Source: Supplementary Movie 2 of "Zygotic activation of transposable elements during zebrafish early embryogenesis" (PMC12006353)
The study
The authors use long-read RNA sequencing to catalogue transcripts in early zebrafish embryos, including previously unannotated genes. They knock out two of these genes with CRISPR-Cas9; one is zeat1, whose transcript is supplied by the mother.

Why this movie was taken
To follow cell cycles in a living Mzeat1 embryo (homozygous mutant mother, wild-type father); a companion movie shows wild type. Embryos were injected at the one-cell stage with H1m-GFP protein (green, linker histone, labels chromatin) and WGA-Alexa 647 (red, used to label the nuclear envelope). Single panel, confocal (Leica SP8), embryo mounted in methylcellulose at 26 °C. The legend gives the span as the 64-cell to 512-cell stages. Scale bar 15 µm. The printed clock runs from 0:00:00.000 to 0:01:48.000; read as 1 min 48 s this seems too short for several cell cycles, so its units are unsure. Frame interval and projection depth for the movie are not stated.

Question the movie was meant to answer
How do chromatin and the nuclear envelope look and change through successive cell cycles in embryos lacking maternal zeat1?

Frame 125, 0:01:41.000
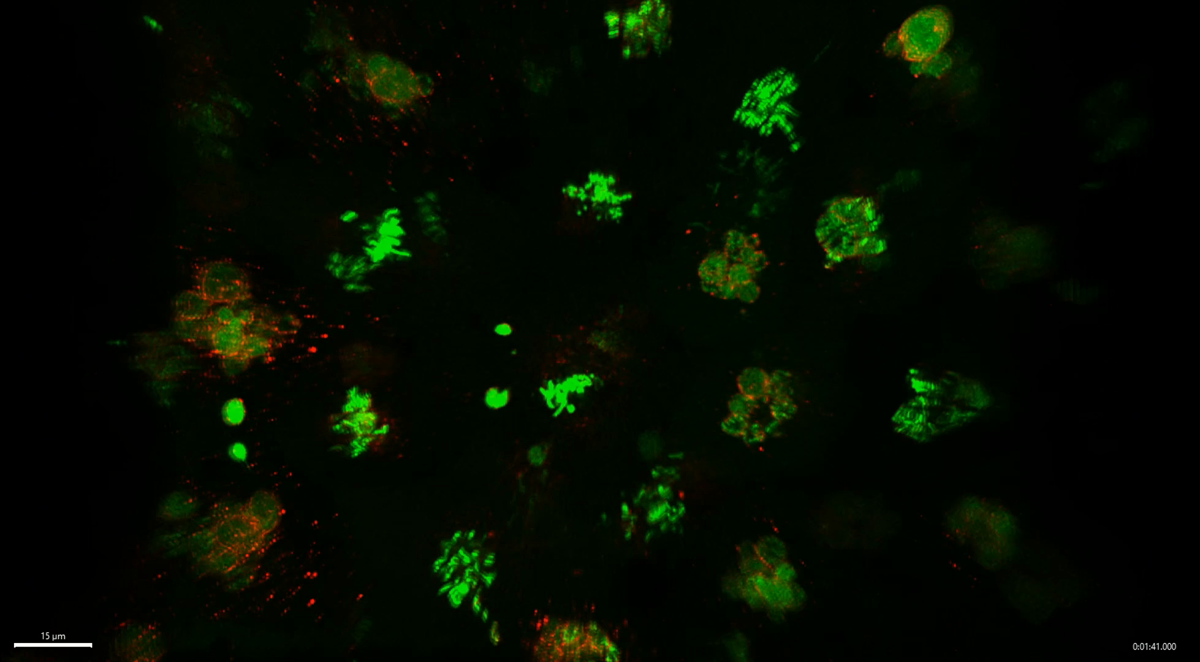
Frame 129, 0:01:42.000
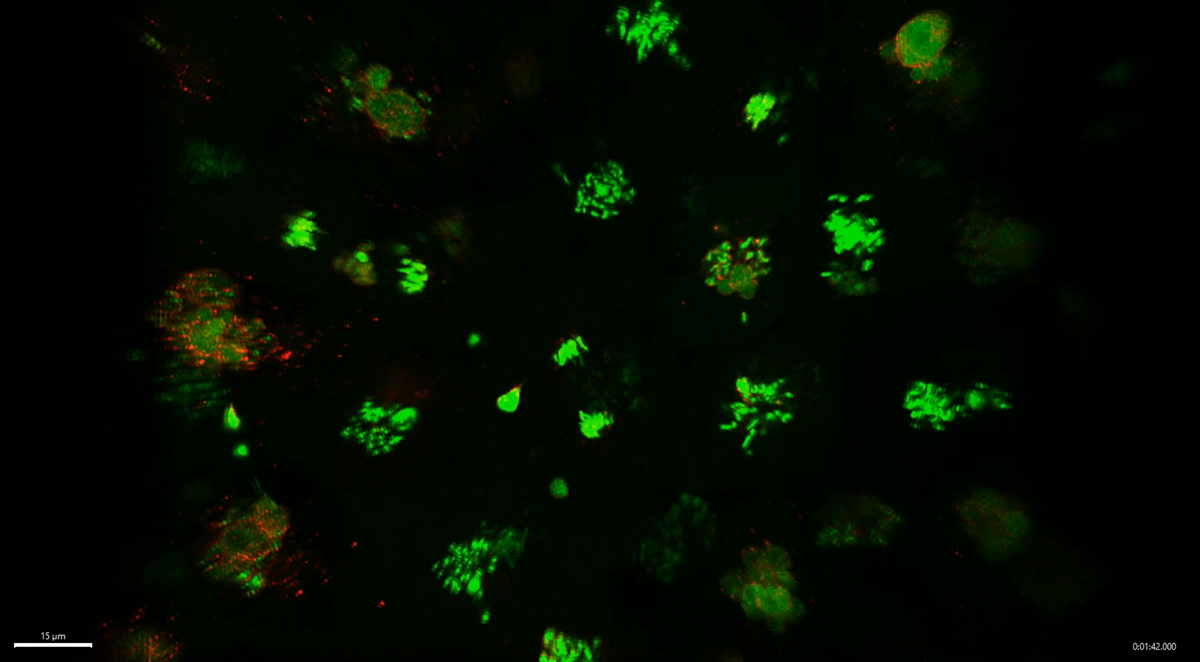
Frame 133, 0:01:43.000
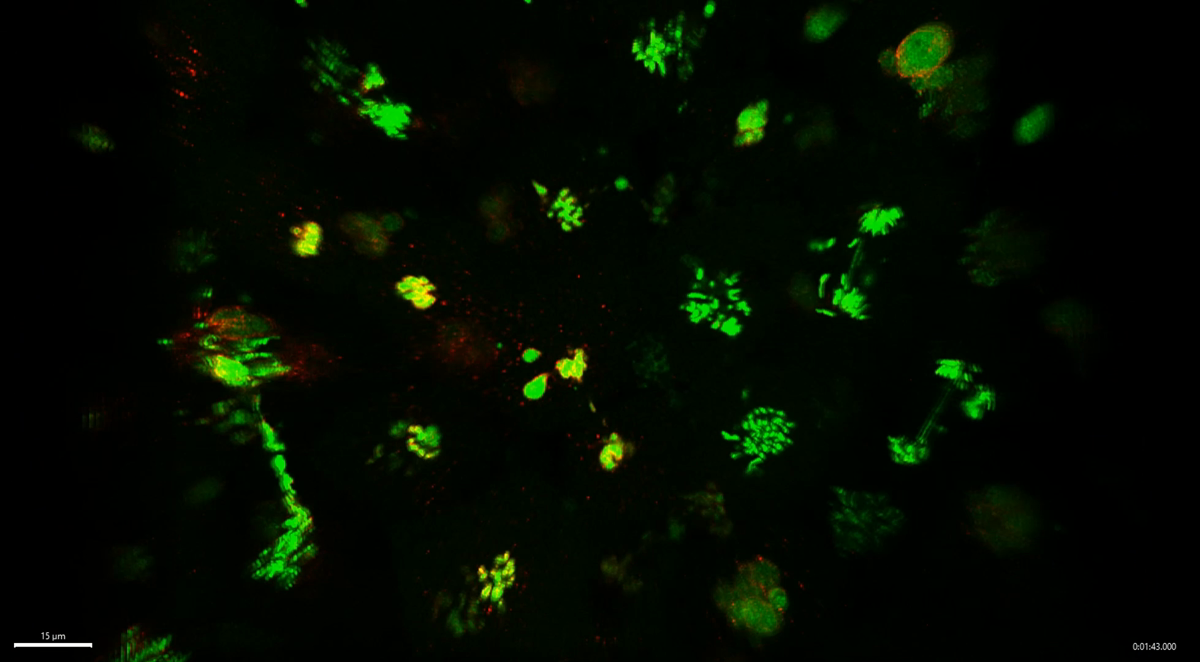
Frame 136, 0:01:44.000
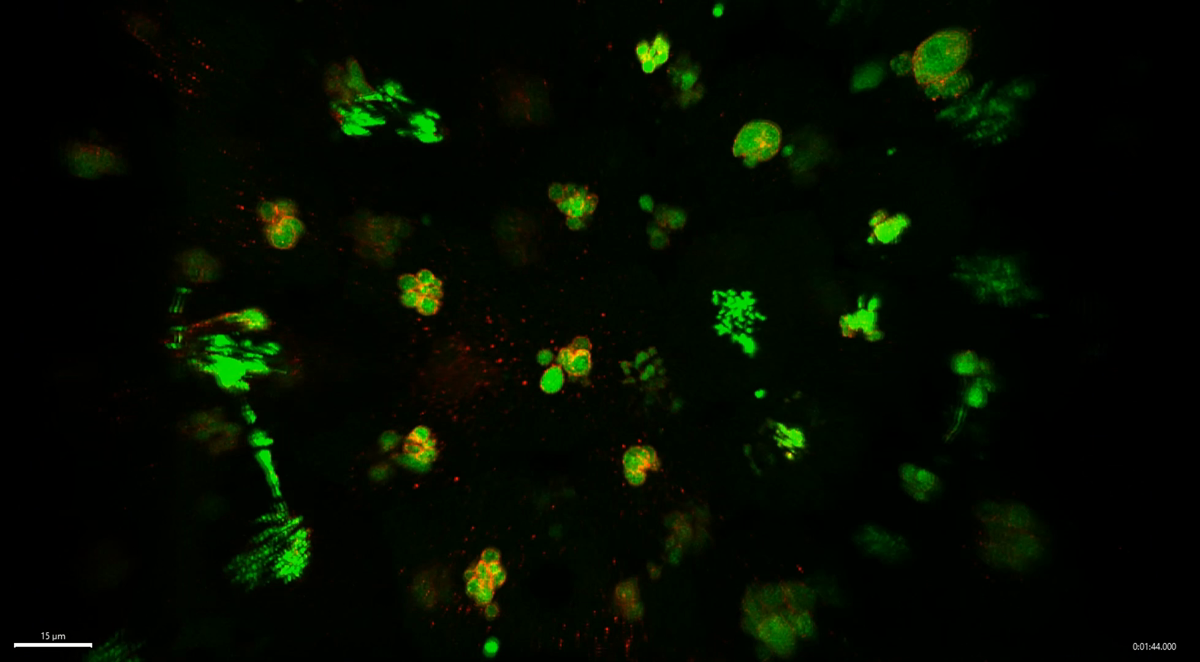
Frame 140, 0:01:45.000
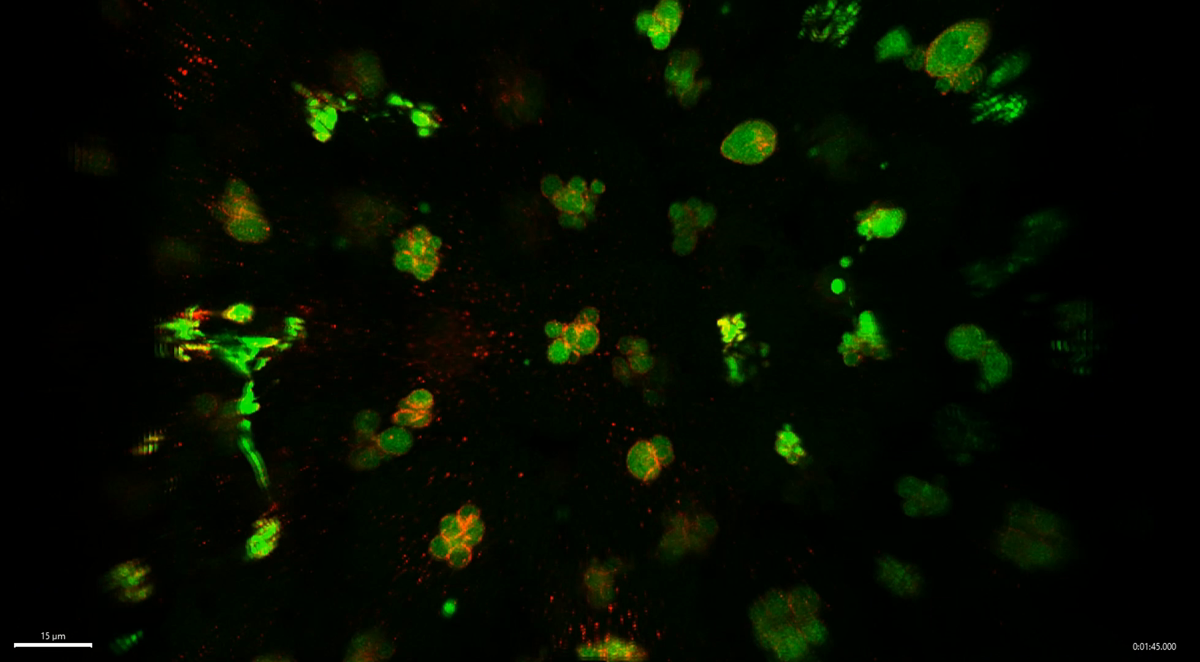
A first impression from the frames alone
At least two nuclei rebuild as nearly smooth single ovals without maternal zeat1, apparently from compact chromosome sets. Seen: a compact, WGA-coated set at 1:43 becomes a smooth, H1m-rich oval by 1:44 and stays unlobed to the end, while neighbouring sets become rosettes of rimmed lobes. The corner nucleus also went from a compact set (frames 103-106) to a large rimmed oval with only small side lobes. The fusion defect is therefore not absolute. Established: in human cells BAF crosslinks chromatin into one mass so that a single envelope forms. Inference: the main zeat1-linked fault may be loose packing of anaphase chromosomes, with karyomeres failing to merge because they start too far apart. This would put lobed nuclei downstream of segregation or chromosome clustering, opposite to a primary membrane-fusion defect.

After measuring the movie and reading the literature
One of 20 mutant nuclei rebuilds smooth
In one zebrafish embryo lacking maternal zeat1, 1 of 20 followed nuclei rebuilt as a smooth oval, whereas 13 of 13 in a wild-type embryo did, and how tightly the chromosomes were packed does not explain the difference.

Two tests that would settle this cannot be run: there is no z-stack and no second mutant movie. Everything below comes from one embryo per genotype.

In early zebrafish cells, membrane first wraps single chromosomes or small groups (karyomeres), which then join into one nucleus. In the Mzeat1 movie most nuclei stay as clusters of rimmed lobes. The first reader saw smooth exceptions and proposed that tight chromosome packing lets them escape.

The exception is real but single. Of 20 mutant sets followed to later interphase, 1 became a smooth oval and 19 did not. That oval has solidity 0.97-0.98, as in wild type (about 0.97), against a mutant median of 0.88, and one WGA rim. Its GFP total is ordinary. The reader's second case, the corner nucleus, keeps side lobes. Two others, J and M, are nearly smooth with one end lobe. In the wild-type movie 13 of 13 followed sets became round or oval, one of them fading before the end.

Packing does not sort the outcomes. Among 13 last-mitosis mutant sets it did not significantly predict the final outline (p 0.25-0.59). Eleven were tighter than every wild-type set measured, and 10 of those 11 still did not become smooth (with a larger measuring circle, 7 of 8). Wild-type sets scattered as separate coated chromosomes joined within one to three images. Closeness was thus not enough in the mutant, and gaps did not prevent joining in wild type.

Some results lean the other way. Pooling all 20 mutant sets gives rho -0.46, p 0.04, though this mixes cycles during which all structures shrink. A single-frame test of the last mitosis gave the same slope, p 0.12. At the third filmed mitosis mutant sets were slightly looser than wild type (3.16 against 2.98 um, n 5 and 3, not significant). A minor part for packing remains possible.

I favour an incomplete joining defect. This is inference: late merging is hinted at by one bump that vanishes, and leftover activity from the relative bmb was not tested. The oval may instead have been wrapped as one mass.

The paper reports the fusion failure and shows 64- to 128-cell stages in Fig. 6d,e; Supplementary Fig. 19e places Zeat1-GFP at the rim. It counts no smooth nuclei. The nearest other paper opened, PMC7179931, describes micronuclei in bmb mutants. The original bmb paper could not be opened, so rare smooth nuclei may already be known there. Z-stacks scored cycle by cycle and a zeat1;bmb double mutant would decide.

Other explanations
1. Reader's idea, loose packing as the primary fault (about 8%). Tests against: (a) In 13 last-mitosis mutant sets, radius of gyration did not significantly predict final solidity: rho -0.17, -0.24, -0.34, p 0.25-0.59. (b) With a fixed frame and a 32-pixel circle, 11 of 13 of these sets were tighter than the tightest of 13 wild-type sets (2.62 um), yet 10 of those 11 did not become smooth; A, at 2.43, was not among the tightest. With a 38-pixel circle it is 8 of 13 and 7 of 8. These mutant sets are one filmed mitosis later, so this compares spacing, not genotype. (c) Scattered wild-type sets at 2.6-3.4 um still joined, 13 of 13.
Results in its favour: single-frame version rho -0.46, p 0.12; all 20 sets pooled rho -0.46, p 0.04, but pooling mixes cycles. At the third filmed mitosis mutant sets were slightly looser (median 3.16, n=5, against 2.98, n=3; p 0.25-0.57); at the fourth, about equal (n=2 and 10). So a modest looseness is not excluded.
2. Single enclosure of A without any fusion step (about 20%): fits its compact coated look at 129, but equally compact neighbours stayed lobed.
3. Hidden lobes in depth (about 7%): needs a z-stack.
4. Few chromosomes in A: GFP total argues against.

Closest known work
Nearest opened: PMC12006353 (source): same mutant and movie, karyomere fusion failure. Left as new: the count of 1 smooth in 20, and the finding that packing does not account for it.
PMC7179931 (opened in passages): bmb mutants have multiple micronuclei and arrest near mid-blastula, like Mzeat1; no smooth escapers in the passages read.
PMC4291462 (opened in passages): yeast Kar5p, relative of Brambleberry; says karyomere fusion needs Brambleberry, which sits at the places where karyomeres meet.
PMC7289584 (opened in passages): BAF restricts membrane to the surface of the chromosome mass; different system.
PMC8786303 (opened in passages): Ki-67 and chromosome clustering at mitotic exit; no karyomeres.
Abrams 2012, PMC3700733: tried, not in the open collection; it may already describe occasional fused nuclei in bmb.

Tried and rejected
Corner nucleus as second smooth case: side lobes persist. Compactness as predictor: radius of gyration, hull area and set solidity, three thresholds, two circle sizes; not significant within the last mitosis, significant only when cycles are pooled (p 0.04). Mutant sets more compact than wild type (p 0.0002; 0.0009 and 0.04 with single frames): not claimed as a genotype effect, because the mutant group is one mitosis later. My earlier statement that mutant sets are no looser at matched mitoses is weakened: n is 5 v 3 and 2 v 10, and the third-mitosis mutants lean looser. Rise of smooth nuclei with time: not shown, since the sharpness filter leaves 0-2 early mutant nuclei. Chromosome-poor A: not supported. Searches gave no zeat1 follow-up.

